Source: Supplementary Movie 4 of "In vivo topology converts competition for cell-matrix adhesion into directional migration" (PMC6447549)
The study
The authors use cephalic neural crest cells of the frog Xenopus laevis to ask how migrating cells integrate different external signals, in particular the chemokine Sdf1 and the secreted class 3 semaphorins Sema3A and Sema3F.

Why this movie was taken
It belongs to culture assays in which pieces of neural crest (explants), dissected from stage 18 embryos, are plated on dishes and followed over time. Left column, labelled Controls: two explant examples on Fibronectin alone. Middle and right columns, labelled semaphorin 3F at 480 ng/mL: four examples on Fibronectin plus coated Sema3F. A black vertical line separates controls from Sema3F. Bright field, 10X objective, no fluorescent marker. One picture every 3 min, stated duration 8 h; no clock or scale bar is visible in the frames supplied. The file opens with a text title card, and its 129 frames are fewer than 8 h at that interval would give, so the exact time per file frame is unsure.

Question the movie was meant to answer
Does coated Sema3F change how neural crest explants behave on Fibronectin over time, and if so, how?

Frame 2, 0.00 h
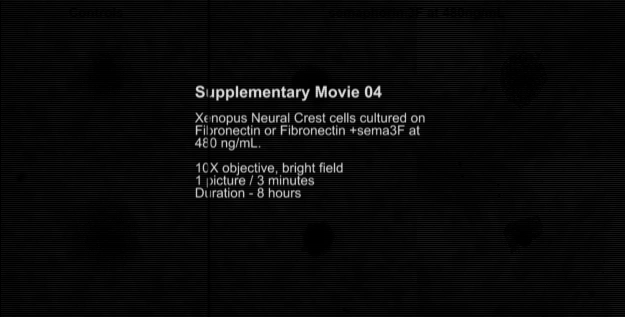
Each explant is a small piece of cephalic neural crest, a cohesive group of cells taken from a stage 18 embryo around the time they would begin to migrate. In earlier work on *Xenopus*, these cells grip Fibronectin through integrins, mainly α5β1, and extend Rac1-driven lamellipodia. Where they touch, N-cadherin-dependent contact inhibition suppresses protrusions and directs them toward free space, so the sheet flattens, spreads and sheds cells, while C3a-based co-attraction limits scattering. Sema3F is known to act through neuropilin-2 and plexin-A receptors, and plexin signalling can lower integrin adhesion and Rac activity. Here it coats the whole dish, so the cells meet it everywhere, with no Sema3F-free territory to escape to. The assay therefore asks whether it changes adhesion, spreading and dispersal themselves, rather than whether it steers cells away.

The cultures are only faintly visible behind the title card. The two control explants are diffuse dark patches; on Sema3F, the lower middle explant looks compact and round, and the right-hand pair have more irregular outlines. Thick, piled-up cells absorb and scatter more light, so the dark patches probably mark tissue that is not yet fully flattened. Protrusions and single cells cannot be judged, so any difference between conditions remains open.

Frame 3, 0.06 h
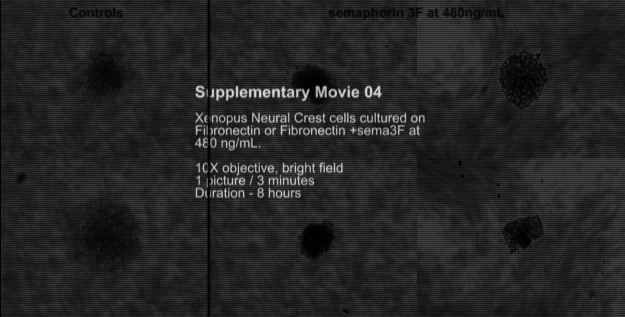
The neural crest has not visibly changed over these few minutes; the title card is fading, so the starting state of the explants is easier to read. Both control explants thin out gradually from a dark centre to a grainy, ill-defined rim, as expected if edge cells have already gripped Fibronectin and begun to flatten outward while the core is still piled up.

On Sema3F, the lower middle explant and the right-hand pair have sharper borders. The lower middle one is dense, with only short bumps at its edge, and the upper right one shows a cobblestone of separately outlined, probably rounded cells. The upper middle one is partly hidden but has a softer fringe, so the group is not uniform. Weaker integrin adhesion or less Rac-driven protrusion could keep cells rounded like this, but so could differences in explant size, time since plating or focus. Only the coming hours of spreading can separate these.

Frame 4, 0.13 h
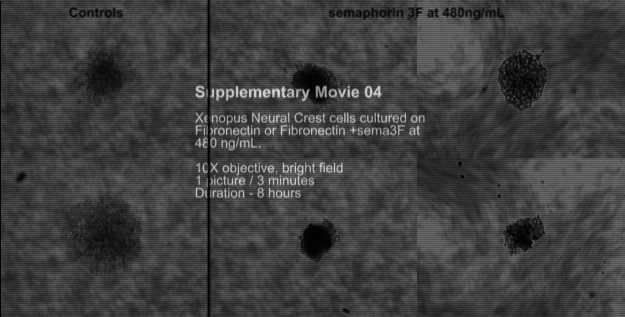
The neural crest on Sema3F is not inert: at the edge of the lower middle explant, a few cells now stand out as short, pointed projections, mostly on one side, where the last note described only short bumps. The upper middle explant has a loose, ragged fringe of small cell-sized outlines. Some edge cells therefore seem able to grip the coated Fibronectin and push outward, which argues against a complete block of adhesion or protrusion. The title card is still fading, so part of this may be better visibility rather than new growth.

Neither these cores nor the cobbled right-hand explants have visibly widened, and the two controls keep their broad, grainy rims. Spreading by cell crawling would barely show over a few minutes at this magnification. What remains to be learned is whether the Sema3F projections hold and pull cells outward, as stable integrin adhesions would allow, or detach and retract, as might be expected if plexin signalling weakens adhesion.

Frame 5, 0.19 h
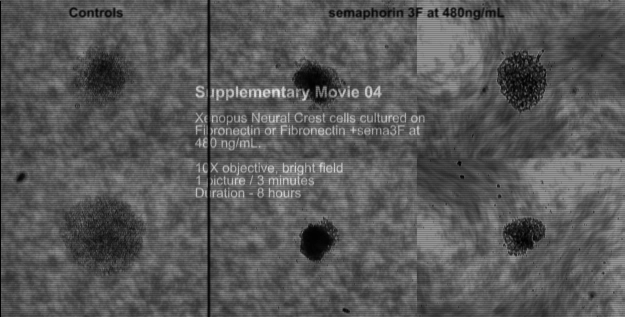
The neural crest on Sema3F is rearranging without clearly spreading. The lower right explant has gone from an angular piece to a more rounded mass with a notch on one side, while covering about the same area. Cells that hold each other more tightly than the dish would round up this way, through N-cadherin adhesion and cortical actomyosin tension, so weakened integrin grip is a plausible cause. Rounding after dissection could look the same.

The upper right explant keeps its cobblestone of separately outlined cells and stays about the same width, although its margin has shifted locally. Its narrow projection persists, looking thinner and more drawn out. This could be a cell tethered at its tip, but whether it pulls outward is unclear. The edge cells of the lower middle explant also still project, so they have not simply detached.

The lower control now looks like a broader, more even grainy disc, consistent with flattening on Fibronectin, but the fading title makes its thin rim easier to see, so real expansion remains unproven.

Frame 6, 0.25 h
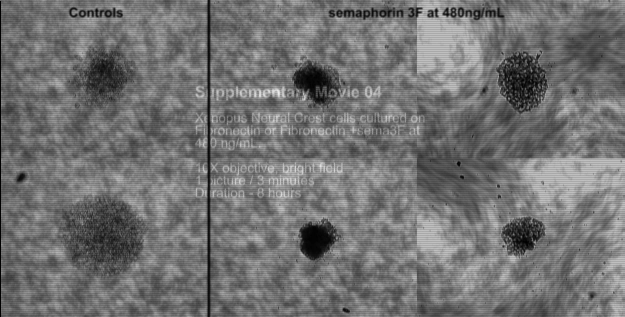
The Sema3F explants are still reshaping locally rather than spreading. In the lower right explant, the notch noted earlier has largely filled in, leaving a smoother margin around a similar area. Neighbouring cells have probably moved into the gap and restored contacts, driven by cell-cell adhesion and cortical tension. That fits a group still cohesive enough to rearrange, but closing a notch needs little grip on Fibronectin, so it does not test whether Sema3F weakens integrin adhesion.

The upper right explant remains a compact cobblestone, and its narrow projection persists without visibly drawing the group outward. The lower middle explant keeps its loose fringe of separately outlined cells on one side of a dense core; these cells have neither retracted nor clearly advanced.

Neither control has measurably widened as the title fades, so the apparent broadening of the lower control in the last note was probably better visibility. Its wide, thin form instead suggests it was already flatter when filming began.

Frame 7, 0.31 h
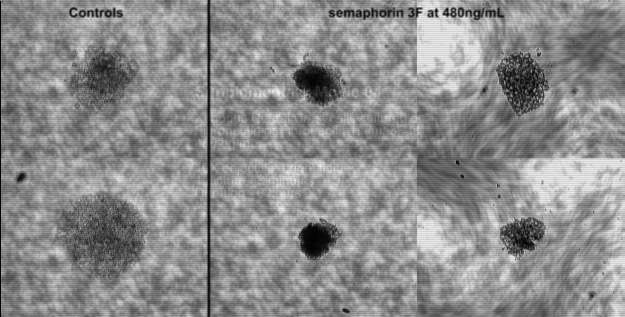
Both control explants appear to be flattening on Fibronectin. Each reaches a few percent farther out, the lower one at least as much as the upper, and the upper one's dark core thins to a more even grain. Piled-up cells are probably settling onto the dish as edge cells pull outward through integrin-anchored lamellipodia. The title is still fading, and a small focus change could also lighten the core, so this is provisional.

On Sema3F, the explants stay compact and keep remodelling their edges. An indentation is again visible in the lower right explant, so the notch closure I described was not a lasting repair; its cell contacts are probably still shifting. The upper right explant has lengthened slightly without clearly enlarging, and its narrow projection now looks broken from the margin, which weakens the idea of a tether pulling the group outward. The lower middle explant keeps its loose fringe around a dense core. Cells here move, but without net spreading, consistent with weak grip though not yet proof of it.

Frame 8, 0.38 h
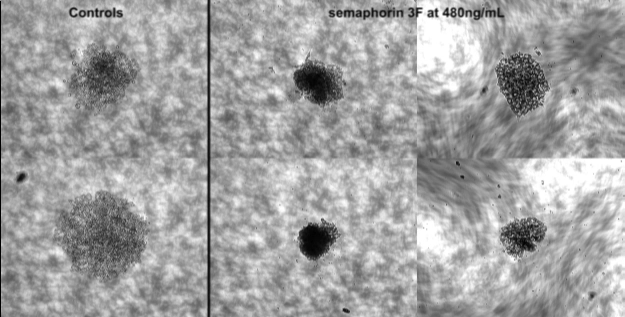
The neural crest on plain Fibronectin is probably still creeping outward: the lower control has widened by about 4% all round and its rim is more scalloped, as if small groups of edge cells advance together. The last of the title has cleared, which sharpens thin rims, so this gain is provisional. The upper control keeps the lighter core of the last note, although its centre is still darker than its ragged skirt, so cells there are still piled up.

On Sema3F, the upper middle explant changes most. Its looser side has opened slightly into separately outlined cells beside a dense core, and a thin spike now stands out from its top margin. Some cells can therefore loosen and perhaps protrude on this coating. The lower middle explant's fringe persists with little net advance, and the right-hand pair keep nearly the same size, the lower one still notched. Sema3F cells thus remain active at their edges, but this has not yet become group-wide spreading, consistent with reduced traction.

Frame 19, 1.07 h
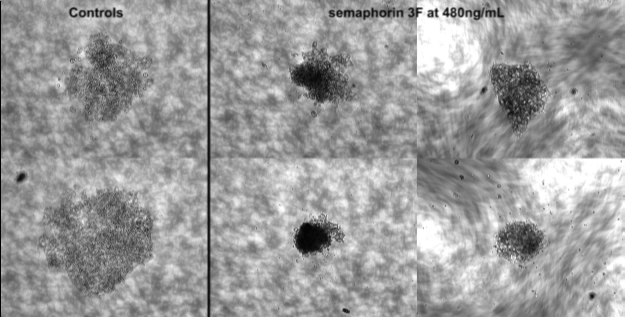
The control neural crest is now clearly spreading on Fibronectin: with the title gone, the provisional gain holds. The lower explant has widened steadily by roughly a fifth, breaking into lobes with small gaps behind one advancing margin. Edge cells there probably pull outward faster than followers fill in, as integrin-anchored protrusions and contact inhibition would predict. The upper control expands too, and its core has thinned, leaving one denser lobe at its margin.

On Sema3F the response is uneven. The upper middle explant sheds loose cells around a persistently dense core, so this coating does not abolish detachment or some outward movement. The lower middle explant extends its fringe only on one side. The upper right mass changes from oval to pointed and shifts slightly without much gain in area, and the lower right one rounds up as its notch closes. Cell-cell cohesion and cortical tension seem to outweigh grip on the dish there, consistent with reduced integrin adhesion, although bright field cannot show which step is weakened.

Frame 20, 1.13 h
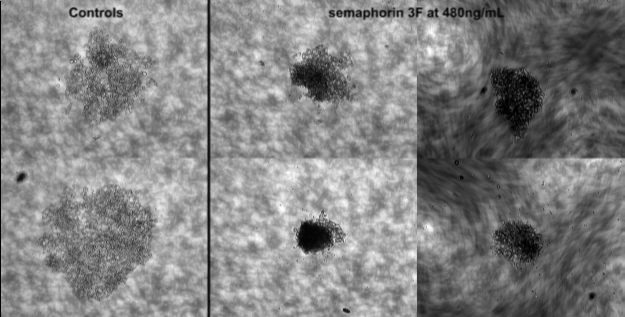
The control neural crest keeps spreading on Fibronectin at a slow, steady pace. The lower explant's margin has crept a little farther out on several sides, and the upper one is looser, with more gaps between cells and a few strays at its rim. Edge cells are probably pulling forward faster than their neighbours follow, straining or opening cell-cell contacts.

On Sema3F, activity remains local. In the upper middle explant, the cell drawn out at the tip of the upper fringe has pulled back and rounded that margin, while a cell already detached on the opposite side sits slightly farther away. Retraction and escape therefore occur side by side, and one such withdrawal does not show that detached cells rejoin. The lower middle explant's fringe reaches slightly farther around its unchanged dense core. The upper right mass has pulled in along one flank, while the lower right one bears short, spiky edges with barely any gain in area. Such brief protrusions without lasting advance fit weak traction. The right-hand pair look darker because illumination dropped, not because their cells piled up.

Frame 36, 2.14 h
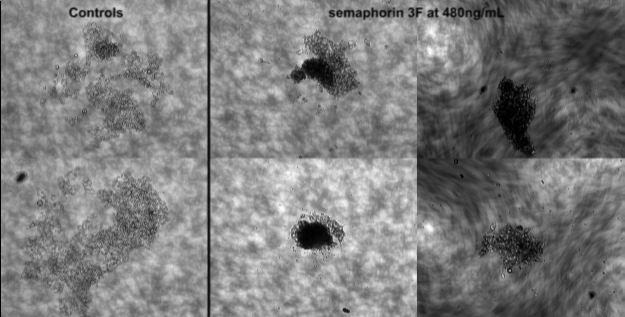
The control neural crest has moved from spreading as a sheet to dispersing. In the lower explant, a small gap opened inside the sheet, widened steadily and joined the outside, leaving a dense arc of cohesive cells facing scattered clusters and single cells. The upper explant held together longer, then split into separate clusters around its persistent dense lobe. Cells on opposite sides of each gap probably pull apart through firm traction on Fibronectin and contact inhibition, until junctions yield.

On Sema3F, most cells stay grouped, but not all. Two single cells leave the upper middle explant one after the other and crawl well clear of it, while its core bends and pinches out a dense knob. The lower middle fringe now wraps over much of an unchanged core. The upper right mass narrows, lengthens and travels as a whole, a change of shape and place rather than spreading. The lower right explant loosens and extends a ragged arm, so its earlier rounding did not last. Cohesion outweighing weakened grip fits, but the escaping cells show that Sema3F does not abolish traction, and reduced contact inhibition could also limit separation.

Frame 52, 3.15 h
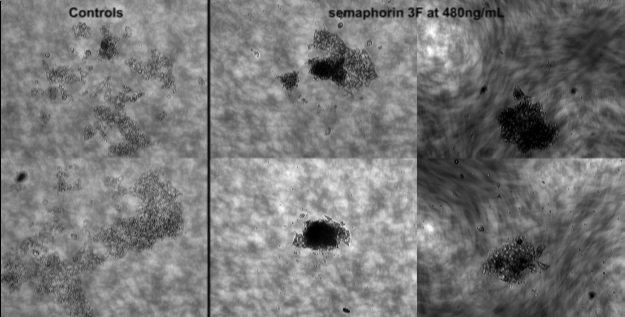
The control neural crest keeps dispersing, but by different routes. In the upper explant, a gap opens near one edge of the central sheet and widens until the sheet frays into strands, as expected if cells on firm Fibronectin pull apart faster than junctions can hold. In the lower one, the dense arc advances outward as a cohesive group while its link to the trailing cells thins. Behind it, two small clusters join into one, so scattering is partly reversible, perhaps through co-attraction.

On Sema3F, the upper middle explant's pinched knob separates early, drifts off and then loosens, while the main sheet flattens beside its dense core, so traction can break whole groups apart as well as free single cells. One earlier escapee turns back toward the explant. Elsewhere, cells remodel without lasting spread. The lower middle fringe redistributes around its core, the upper right mass shortens and broadens, and the lower right arm is drawn in as short projections appear on the opposite side. Both right-hand masses also shift across the dish as units, so a mass can be displaced without flattening. Unstable adhesion under cortical tension could explain this, though protrusion may fail too.

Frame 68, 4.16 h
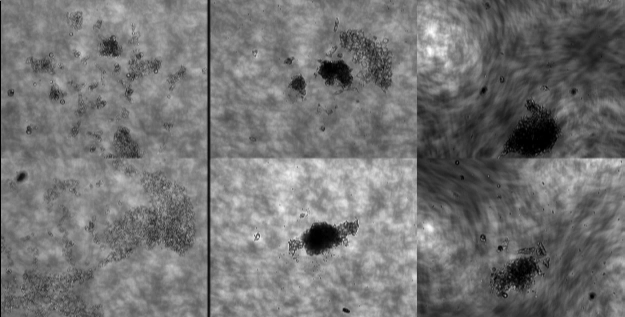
The control neural crest keeps dispersing. The upper explant's strands break into small clusters and single cells, although one remnant gathers into a compact group, so cohesion still acts locally. The lower control's arc fans into a thinner, broader sheet, partly filling its hollow and keeping only a tenuous link to the trailing cells.

On Sema3F, the upper middle explant splits progressively: its flattened sheet moves outward, stretches the junction with the dense core into a sparse bridge, then separates, leaving a few loose cells between. The sheet probably has enough traction to outpull cell-cell adhesion, while the core stays piled up; the core also sheds a small fragment. The lower middle fringe draws into two opposing arms, and a tiny group or single cell escapes, then stalls. In the right-hand pair, elongated cells extend from compact masses. Two single cells leave the upper mass one after the other and stay apart, while some of the lower one's cells detach, not all for good. Sema3F therefore permits protrusion and occasional escape even from the most compact explants, but the cores' failure to flatten fits impaired or unstable adhesion better than a block of motility.

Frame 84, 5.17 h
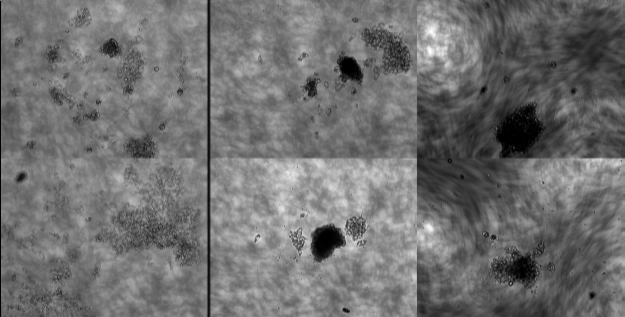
On Sema3F, the cells that can grip the dish now part from those that stay piled up. In the lower middle explant, the core swings from oblong toward upright while both arms are still attached; the arms then separate on opposite sides as small, flatter clusters, leaving a smooth, dense core. The upper middle core also compacts and rounds, drifting after the departing sheet and leaving a scatter of single cells around it. Its knob shifts the same way and finally frays into loose cells. Cortical tension and cohesion probably hold the cores together against weak adhesion, although different cell types within an explant could also sort this way. The crawling cells clearly have traction on this coating. The upper right mass draws in its narrow arm, and the lower right one extends a lobe, then partly withdraws it.

Control neural crest both scatters and regroups. In the lower explant, the link between the two sheets breaks and the trailing one thins into patches. In the upper one, strands and single cells gather into clusters, perhaps through co-attraction, but these remain far apart.

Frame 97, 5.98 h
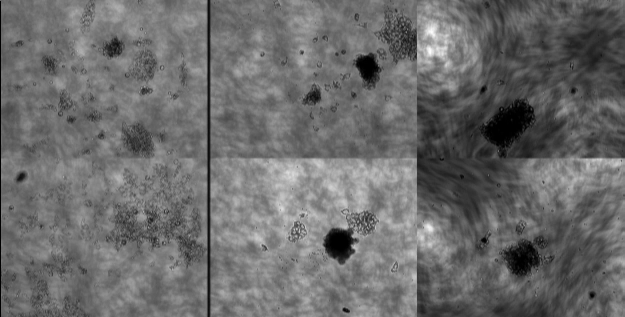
On Sema3F, cells keep breaking away, but separation is often reversible. In the lower middle explant, the core rounds up, then puts out short buds on the side where one detached cluster widens and touches it again, so the split I described was not final. A tiny group or single cell continues outward alone while the opposite cluster merely rounds up. The upper middle knob, which had frayed, regathers into a compact clump before stretching slightly, and its sheet advances out of view with the core drifting behind. Junctions probably re-form wherever traction slackens, perhaps helped by co-attraction. The right-hand masses smooth rather than spread: the upper becomes oblong with a narrow stalk, and the lower draws in its lobe, leaving a few cells outside. Tension pulling in poorly anchored edges would explain this.

Control neural crest stays thin and keeps opening: late on, a gap appears within the lower explant's main sheet as its trailing patches scatter. In the upper one, several clusters broaden, so flattening and regrouping coexist on plain Fibronectin.

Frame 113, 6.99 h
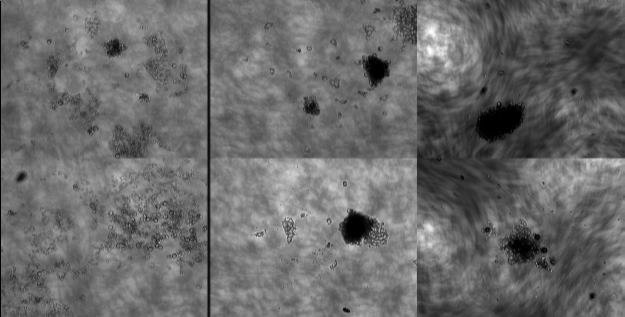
On Sema3F, cohesion regains ground. In the lower middle explant, a narrow contact between core and flatter cluster broadens early; the core then moves toward the cluster, which swings around its flank as one piece. Re-formed junctions and tension probably pull the poorly anchored core along, partly reversing the split. Yet one cell leaves that cluster and travels off alone, and the opposite cluster elongates and sheds a cell or two, so escape continues.

The upper middle knob compacts while its sheet keeps leaving view. The upper right mass withdraws its stalk midway and becomes a smooth oval, as expected if its anchorage fails. The lower right mass first gathers in nearby cells, then releases rounded, dark cells on one side; weak grip could explain this, but so could dying cells.

Control neural crest loosens further: the lower sheet becomes a field of separately outlined cells, and the earlier gap blends into the general scatter. In the upper explant, one central cluster frays while the lowest broadens and notches, though a dense clump persists, so compact remnants are not unique to Sema3F.

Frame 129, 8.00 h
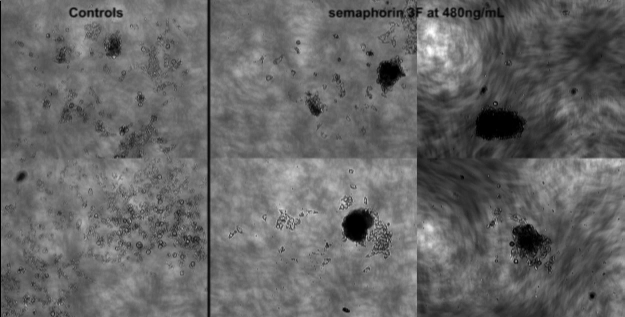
On Sema3F, cells still escape from masses that do not flatten. In the lower middle explant, the rounding core first buds, then releases a small group from its top, while the flatter cluster stays joined to its flank and slides along it; the opposite cluster loosens into strings of cells. The upper middle core extends a tail, loses a few cells nearby, then draws the rest in. Unstable anchorage under cortical tension could produce both outcomes. The upper right mass merely levels out with little change in area. Most of the lower right mass's dark, rounded cells no longer stand apart and probably rejoined it, which weakens my suggestion that they were dying.

Control neural crest disperses further: the lower sheet is now mostly separate cells, and the upper explant's central cluster fragments while its dense clump loosens slightly.

Over the movie, coated Sema3F limits spreading and dispersal, variably between explants, without abolishing motility. Reduced integrin adhesion fits, but was not measured here.

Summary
Neural crest cells spread when integrin grip on Fibronectin and protrusion outpull cell-cell adhesion and cortical tension; contact inhibition promotes separation (PMC2913244) and C3a co-attraction regrouping (PMC3272547). The lower control was already broad and thin at 0.25 h, whereas the upper one was smaller with a dense centre. The lower one widened by about a fifth between 0.4 and 1.1 h. Its sheet then opened and fragmented by about 2 h. The upper one split into clusters by 2.1 h, frayed into strands near 3 h and was scattered by 4.2 h. By 8 h most lower-control cells were separate, although the upper control kept one dense clump.

On coated Sema3F, cells remodelled edges, protruded and occasionally escaped singly, but cores stayed dense. The upper middle explant dispersed most: single cells left it from the first hours, and its flat sheet separated from the core by about 4.2 h and largely left view. The lower middle explant extended arms that separated around 5 h; one cluster touched the core again by 6 h and was broadly rejoined by 7 h. The right-hand masses changed shape and place and shed few cells. Cohesion and tension probably outweighed weakened grip, but adhesion, force and signalling were not measured.

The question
The movie answers partly. Coated Sema3F is associated with less spreading and dispersal, without stopping motility. The 1.13 h frame shows controls widening while most Sema3F explants stay compact; 4.16 h contrasts scattered controls with dense cores; 8.00 h shows all four Sema3F explants retaining a dense mass. The upper middle explant's sheet and escaping cells show that inhibition is incomplete. Two further Fibronectin controls in the study's Sema3A assay (Supplementary Movie 2) also spread and scatter, so the control behaviour here is not unusual.

Two controls against four variable explants, the lower control's broader start, and cells leaving view prevent a firm estimate of effect size. Bright field cannot tell reduced integrin adhesion from weaker protrusion or stronger cohesion. According to the study's movie legends, activating the Rac activator Tiam1 lets cells on Sema3A protrude, so low Rac activity is a candidate for Sema3F too, but it was not tested here; nor was Sdf1.

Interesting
First, on Sema3F the two middle explants divide into flat, mobile cells and a piled-up core; a similar sheet spreads from a dense core late in one explant on 60 ng/mL Sema3A in Supplementary Movie 2. Cells may differ in semaphorin sensitivity, or only the bottom layer may reach the dish. The split is clear, its cause uncertain. Neuropilin-2 and plexin-A staining, with mosaic receptor knockdown, could test this.

Second, both right-hand masses travel as wholes without flattening, each moving about one body width by 4.16 h while fixed specks beside them stay put. The upper one then moves sideways, and the lower one returns most of the way to its start. Displacement is certain and stage drift is excluded, but crawling on transient anchors is not proved; the masses could be loosely attached and pushed by fluid. Traction force microscopy and inert beads beside the explant would separate these.

Third, many separate cells in the lower control look small and ring-shaped at 8.00 h. They may have lost spreading after dispersal, through less contact-driven polarity or declining health; focus could mimic this. I am unsure. Membrane labelling, a viability dye and varied plating density would help.

